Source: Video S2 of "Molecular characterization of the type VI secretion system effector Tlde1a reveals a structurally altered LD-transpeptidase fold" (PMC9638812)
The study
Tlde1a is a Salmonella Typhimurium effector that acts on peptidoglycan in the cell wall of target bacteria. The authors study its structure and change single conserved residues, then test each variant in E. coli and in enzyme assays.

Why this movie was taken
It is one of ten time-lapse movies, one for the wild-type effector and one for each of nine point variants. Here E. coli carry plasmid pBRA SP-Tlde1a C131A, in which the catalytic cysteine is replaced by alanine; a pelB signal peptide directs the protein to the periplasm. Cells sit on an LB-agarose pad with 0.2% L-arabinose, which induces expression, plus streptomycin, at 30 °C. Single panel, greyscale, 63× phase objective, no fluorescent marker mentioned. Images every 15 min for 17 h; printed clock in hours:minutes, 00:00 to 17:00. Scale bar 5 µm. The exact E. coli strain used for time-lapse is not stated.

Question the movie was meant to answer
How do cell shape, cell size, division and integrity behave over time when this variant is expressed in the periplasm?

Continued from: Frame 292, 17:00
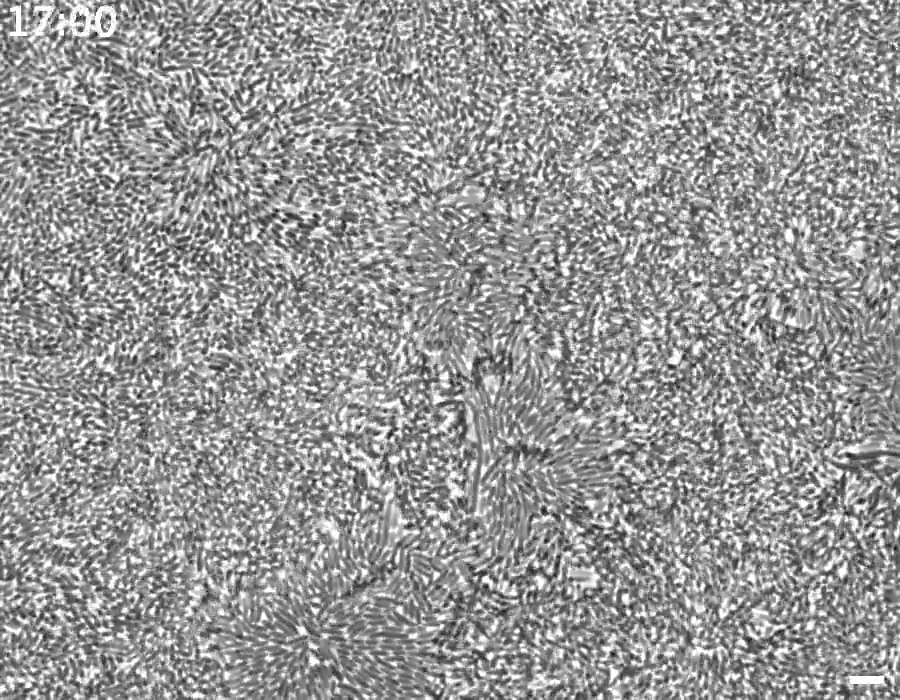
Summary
E. coli's peptidoglycan resists turgor while side-wall insertion and septation keep each cell a rod. Tlde1a normally edits its peptide stems using a cysteine, which C131A removes.

At 00:00, most cells were intact rods, many already dividing. By 02:15 they had formed microcolonies, the faster lineages doubling about hourly; by 04:15 colonies had merged and begun to stack. Relative area then grew more slowly, but margins kept advancing at about 1.3 µm per hour, so crowding and stacking explain much of the change, probably with some nutrient or oxygen limitation. Cells shortened gradually from 02:15 to 06:15, consistent with division outpacing elongation.

From then until 17:00 the sheet closed its gaps at that same pace, driven by slow growth, settling of stacked cells, or both. Rods around shrinking holes turned inward, leaving rosettes when the holes sealed (upper left about 12:00, lower gap after 16:15). A minority stayed arrested, a few cells grew into filaments, and a few faded to pale remnants. No general swelling, filamentation or wave of lysis appeared.

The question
Most cells expressing C131A keep normal shape, size, division and integrity: rods at 02:15–05:15 are slim, and single cells become colonies of hundreds. Later shortening looks like growth limitation, and flat rods around the late gaps and rosettes (13:30, 17:00) are still unswollen. Some abnormal cells were present at 00:00, but filaments and lysed cells also arose later (about 02:15–05:15); they are too few to assign to the variant.

The companion wild-type movie shows when the test becomes decisive. Those cells also grow normally to about 03:00, stop spreading by about 04:15, then thicken, balloon and rupture by 13:30. So C131A's normal growth before 03:00 says little, while its continued spread and slim rods from 04:15 to 07:30, before stacking hides most cells, answer the question clearly for the population. Later frames answer it partly, because rare lysis could be hidden. That C131 is required for toxicity is strongly supported, but still needs proof that the variant is made and reaches the periplasm.

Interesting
1. A few cells lose division but not elongation. The cell beside the central gap grows from about 5 µm at 03:00 to 15 µm at 09:00 undivided, a curved pair reaches about 10 µm by 05:15, and an isolated rod doubles from 3.5 to 7 µm and stops. Other cells never grow, divide once or twice by 02:15 and stop, or lengthen and then shrink and pale. The behaviours are clear; the cause is a guess: residual C131A effect, starting damage, or streptomycin acting on cells that lost the plasmid, if it carries resistance. Test with a plasmid-linked fluorescent reporter, varied streptomycin and an empty-vector control.

2. Rosettes form at four closing holes and all persist to some degree at 17:00, suggesting that converging flow aligns rods and jamming preserves the order. I am confident of the pattern, moderately of the mechanism. Track labelled cells at shorter intervals and compare flow with orientation.

3. Margins advance at a nearly constant 1.3 µm per hour from about 01:15 to 10:30, even while relative growth falls. Perhaps only cells near the edge push it outward while interior growth goes into stacking. Confidence in the speed is good, in the cause moderate. Confocal imaging with a membrane dye, with and without fresh-medium perfusion, would separate edge growth, stacking and nutrient limitation.

